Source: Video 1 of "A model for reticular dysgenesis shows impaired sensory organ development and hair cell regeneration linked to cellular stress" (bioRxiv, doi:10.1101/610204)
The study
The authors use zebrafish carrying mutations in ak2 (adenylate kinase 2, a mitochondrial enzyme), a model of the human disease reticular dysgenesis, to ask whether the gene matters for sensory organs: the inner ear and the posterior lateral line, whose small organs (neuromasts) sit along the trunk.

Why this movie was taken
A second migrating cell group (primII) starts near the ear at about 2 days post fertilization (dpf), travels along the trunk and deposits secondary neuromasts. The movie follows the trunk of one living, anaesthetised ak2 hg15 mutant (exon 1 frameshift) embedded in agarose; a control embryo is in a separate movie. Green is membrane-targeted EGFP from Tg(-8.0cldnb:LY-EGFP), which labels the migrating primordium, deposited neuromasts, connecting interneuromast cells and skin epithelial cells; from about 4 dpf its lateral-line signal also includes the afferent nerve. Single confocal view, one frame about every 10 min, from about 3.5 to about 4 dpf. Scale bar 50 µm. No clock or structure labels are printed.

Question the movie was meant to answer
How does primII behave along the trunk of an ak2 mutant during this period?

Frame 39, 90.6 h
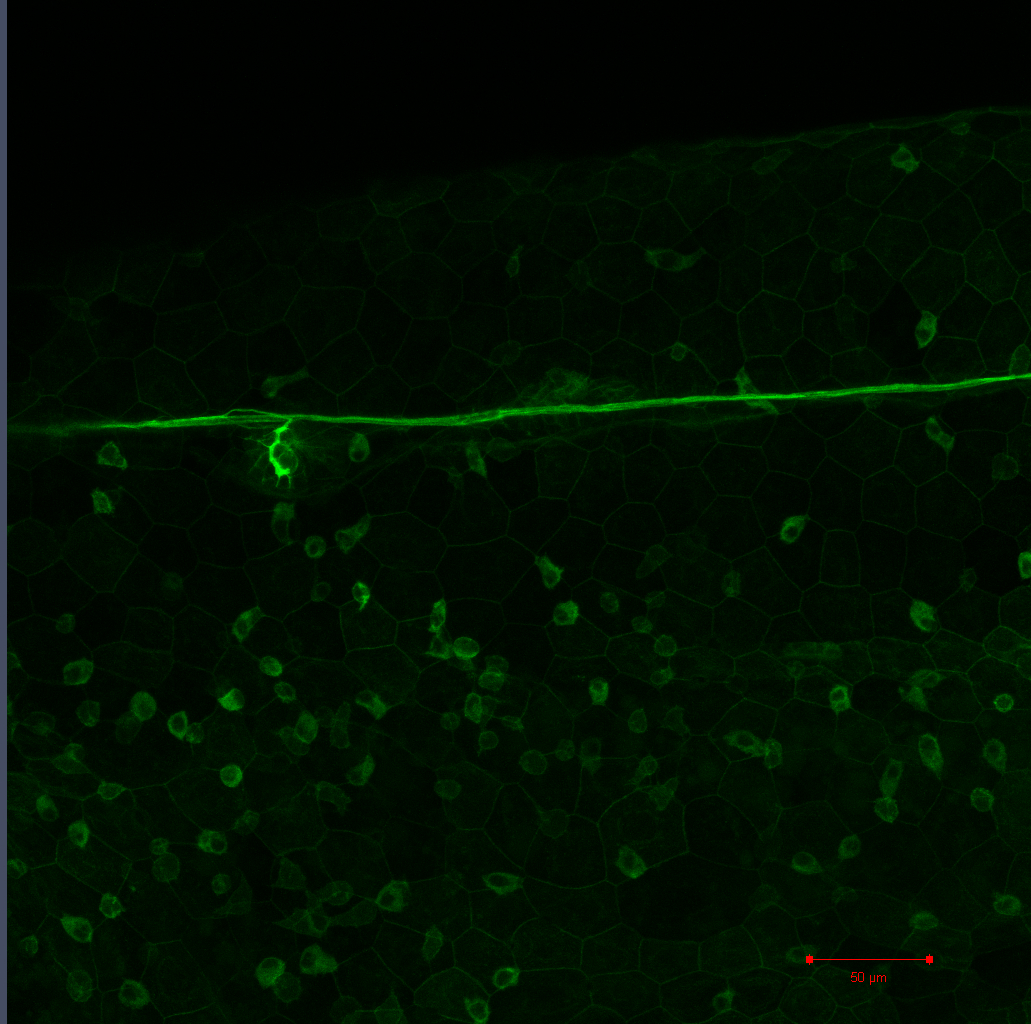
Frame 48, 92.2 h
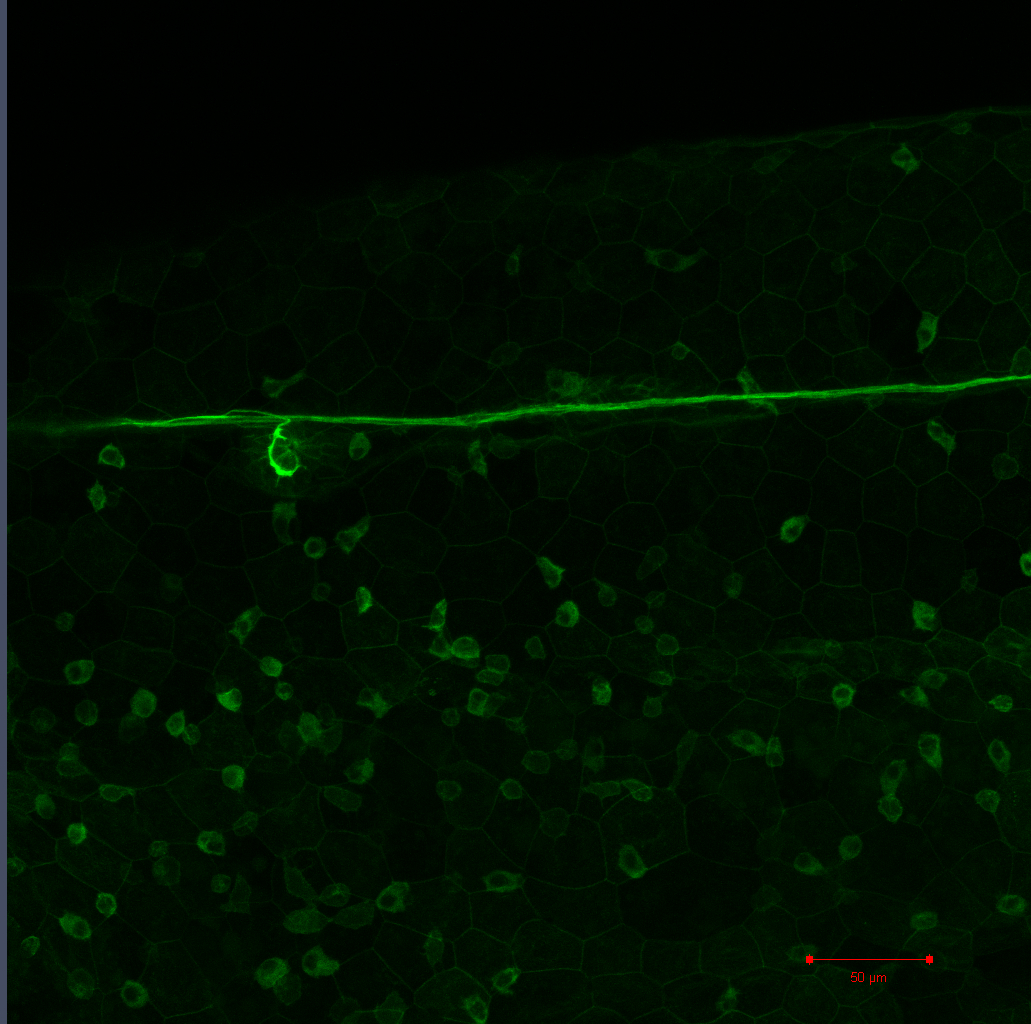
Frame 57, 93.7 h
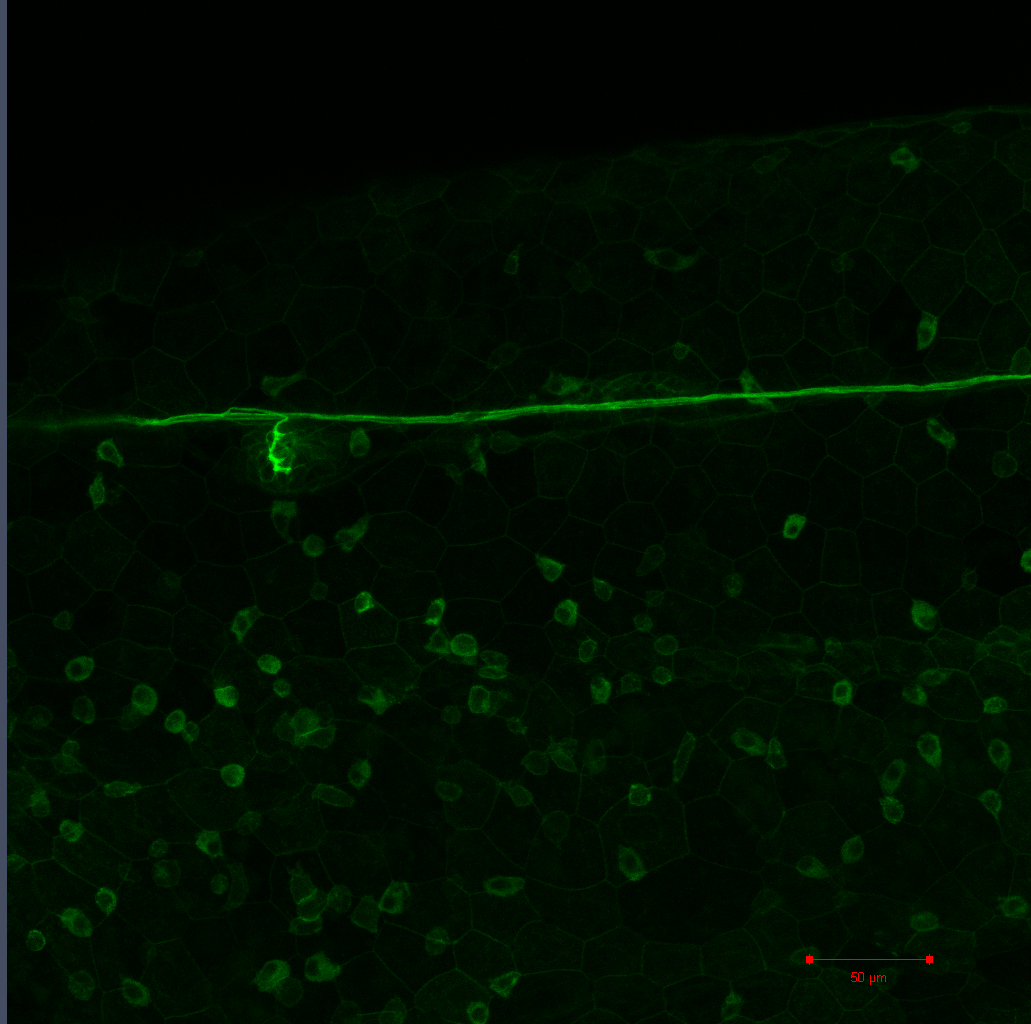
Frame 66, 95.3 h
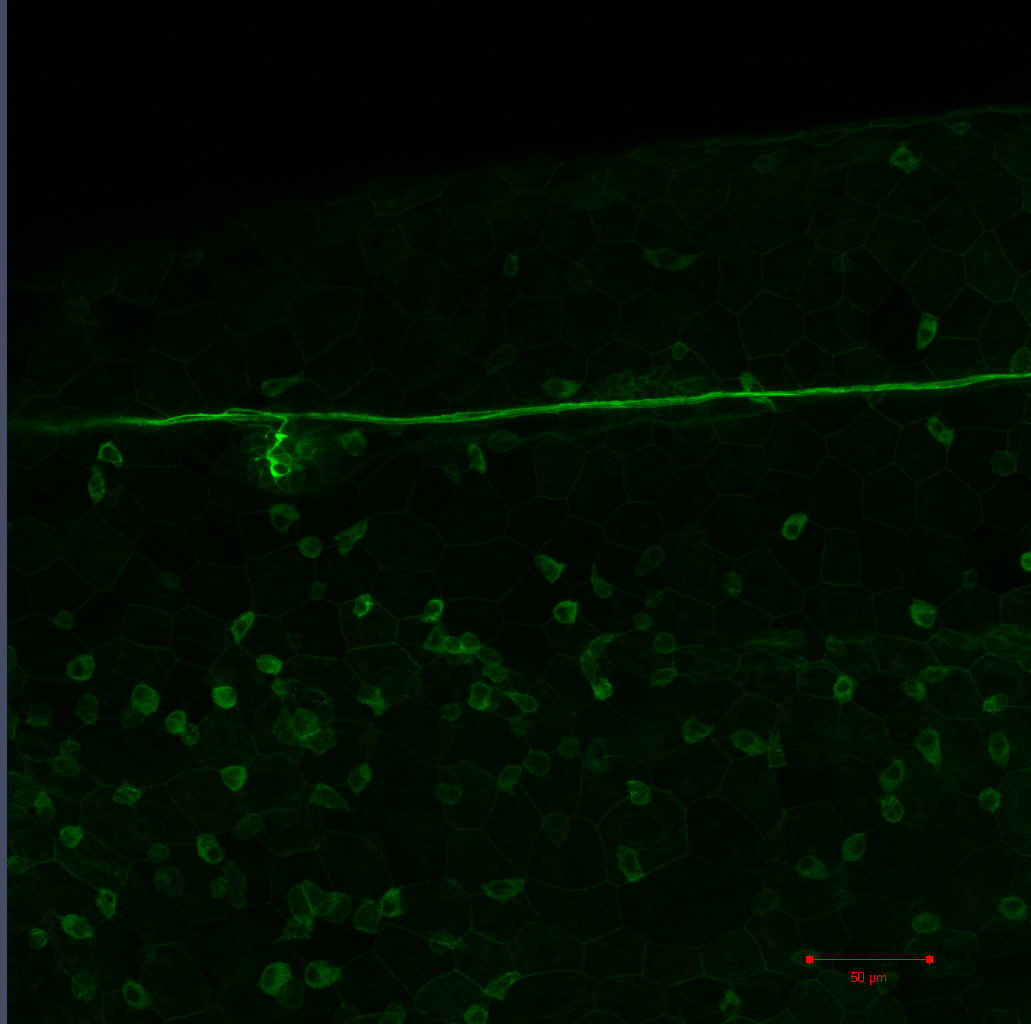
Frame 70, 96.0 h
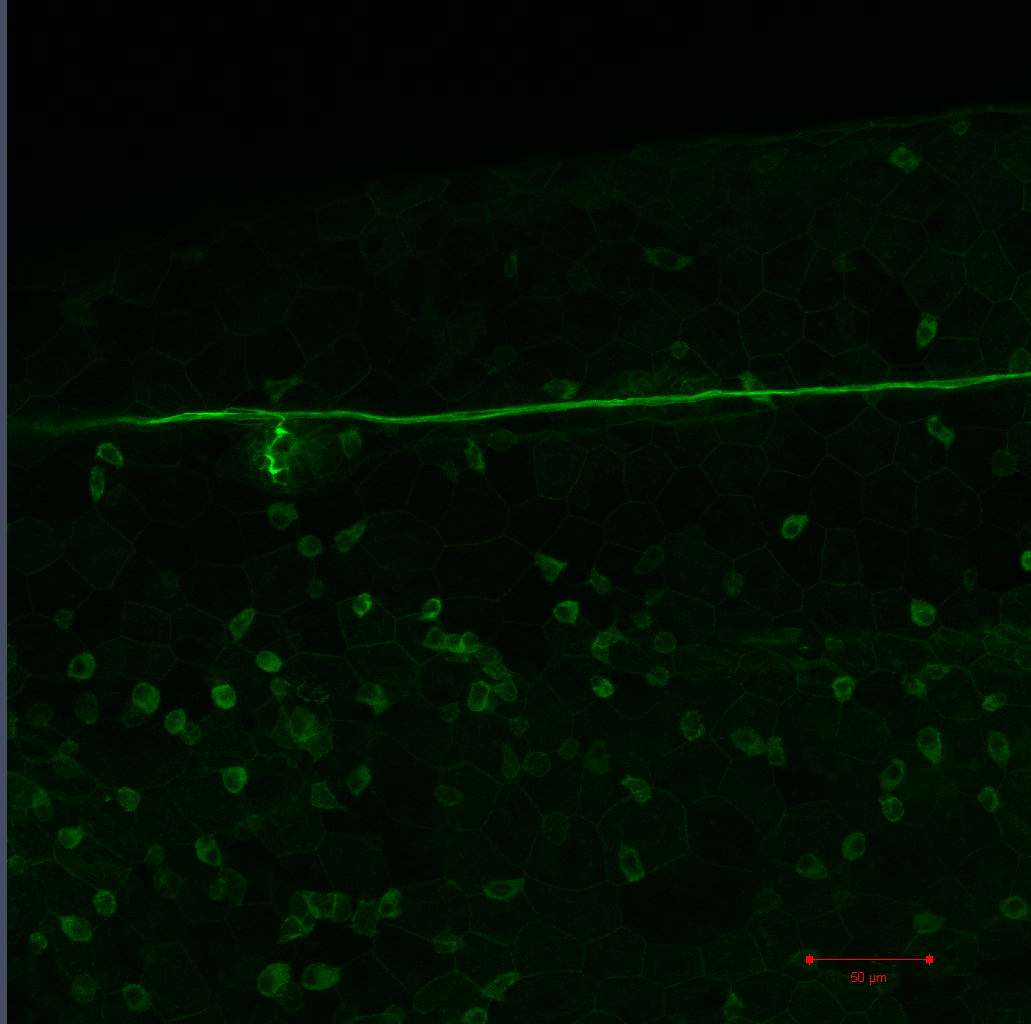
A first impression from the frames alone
Loose group of membrane-EGFP puncta travels through the skin as one unit, then stops. Seen: from about 91.5 h fine puncta appear between skin cells. They drift slowly along a border, cross the star-shaped cell around 94.3-94.6 h, cover roughly 25-30 µm in the next hour or less, then hold position from about 95.3 h, still grouped. Skin borders and ionocytes stay nearly fixed, so this is not tissue drift. Inference: the puncta are probably swallowed labelled membrane inside an unlabelled motile cell such as a macrophage or other skin-resident phagocyte, which would reveal turnover of cldnb-positive cells. Established: ak2 loss affects blood lineages, so a working phagocyte here would be informative. Alternatives are an ionocyte-lineage cell with labelled vesicles, or debris in interstitial fluid.

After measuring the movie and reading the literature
Speckled unlabelled cell crawls through zebrafish skin
In the skin of one mutant zebrafish larva, one cluster of tiny green specks stays together, crawls about 50 micrometres past stationary skin cells and then settles into a ring, probably because the specks sit inside one roaming, otherwise unlabelled cell such as an immune cell that has swallowed labelled membrane.

Limits first. This is one travelling unit in one mutant embryo, one colour, with no leukocyte marker and no depth. I found no dark cell body inside it, since the ring interior is brighter than nearby skin, and no uptake event. A second faint group near the scale bar looked similar by eye but its spot counts are not above chance, so I do not count it.

The observation itself holds. Fine EGFP-bright puncta appear at frames 44-46 in the skin below the neuromast, left of a group of ionocytes; those places were nearly empty before. The group idles for about two hours, gaining some 14 µm, then passes the star-shaped cell and covers about 34 µm in 1.4 h while the surrounding tissue shifts 0.24 µm. It holds position from frame 66. It numbers 4-17 puncta within an 11 µm radius, except for two or three at frames 58-60 beside the bright cell, where tracking is weakest. Random places hold 0.7 on average and reach eight in 0.04% of cases.

The behaviour resembles a crawling cell: puncta string out with a leading set, close up, and end as an elliptical ring. Free debris should scatter, and resident keratinocytes do not cross their neighbours. That one cell encloses the puncta, and that it lies under the surface layer, are inferences. The speed, about 0.4 µm/min, lies in the range reported for macrophages around injured neuromasts. A macrophage or other leukocyte carrying engulfed membrane is likeliest (55%). A weakly labelled epithelial-lineage cell or metaphocyte, and autofluorescent granules, remain open.

The control movie shows no such unit in its in-focus trunk skin. The detector would probably have found one: puncta pasted into that skin are recovered in 68-100% of trials. But the matching ventral skin is out of focus there and the tissue later deteriorates, so nothing follows about ak2.

The source paper, in the passages read, uses this movie only for primII migration. Figure 4B shows this experiment cropped around the nerve. Figure 6 shows raised cell death in this line, a possible but unlinked source of debris. Figure 9 marks nothing comparable. Macrophages holding cldnb-driven label are already published after neuromast ablation.

So the event is real and probably ordinary. Any statement about phagocytes in ak2 loss needs mpeg1 and mpx reporters, z-stacks every 1-2 min, and counts in mutants and siblings.

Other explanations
(1) A weakly labelled epidermis- or ionocyte-lineage cell, or a metaphocyte (ectoderm-derived, macrophage-like), whose own EGFP sits mainly in endosomes: 18%. For: many labelled cells crawl in this field; metaphocytes are motile with an epithelial gene signature; ring interior slightly bright. Against: the labelled movers have clear membrane outlines and this unit does not; metaphocytes engulf poorly, and that paper describes its skin wave from 15 days.
(2) A leukocyte or pigment cell with autofluorescent granules rather than EGFP: 11%. For: no outline; bright granular sheets appear as control tissue fails. Against: nothing specific; one colour cannot separate them.
(3) Free debris in tissue fluid, on the surface, or an apoptotic fragment cluster: 9%. Against: stop-go motion, elongation, regrouping into a ring, no dispersal.
(4) Vesicles in resident keratinocytes: 4%. Larval keratinocytes do clear axon debris, but the unit crosses stationary skin cells.
(5) Airineme vesicles pulled by a macrophage: 1% (search result only); no filament seen.
(6) Drift, noise or other imaging artefact: 2%.

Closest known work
PMC9285731 (opened by keyword): nearest. mpeg1 macrophages with green lateral-line material inside after neuromast ablation in a cldnb-reporter line; more than half move at 0.2-2 µm/min; macrophages crawl along the lateral line. Same: macrophage carrying cldnb-driven label. Differs: induced ablation, two colours, a different reporter, no ak2 mutant. What is left as new is only an uninduced, unmarked example in one ak2 mutant's trunk skin.
PMC7820375 (opened by keyword): 1-2 macrophages within 25 µm of undamaged neuromasts; hair-cell debris taken up after neomycin. Differs: injury, fixed tissue.
PMC10110399 (opened by keyword): adult skin Langerhans cells engulf axon debris; states that larval keratinocytes clear it in larvae. Differs: adult scale, axon debris.
PMC7237208 (opened by keyword): motile, weakly phagocytic metaphocytes; supports a rival.
PMC6955229 (opened by keyword): published version of the source.
PMC7479939, PMC12491826 (not opened): macrophages pulling airineme vesicles.

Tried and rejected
Drift, duplicate frames and noise as causes. First spot detector dropped because its counts did not exceed its null; replaced by a blob-shape detector with random-disc and before-arrival nulls, which also passed a paste-in test. A second group near the scale bar, kept in my first draft as a repeat: measured and not above chance, so dropped. Dark cell body inside the ring: not found. Engulfment event or source cell at frames 30-52: none seen; a labelled cell leaves the neighbouring group rightward at frames 41-47, away from the puncta. Whole-field search for equivalents: the other clusters inspected were a labelled motile cell's edge or deeper streaky tissue. Literature search for ak2 and leukocytes: no zebrafish skin-phagocyte result among the papers listed.

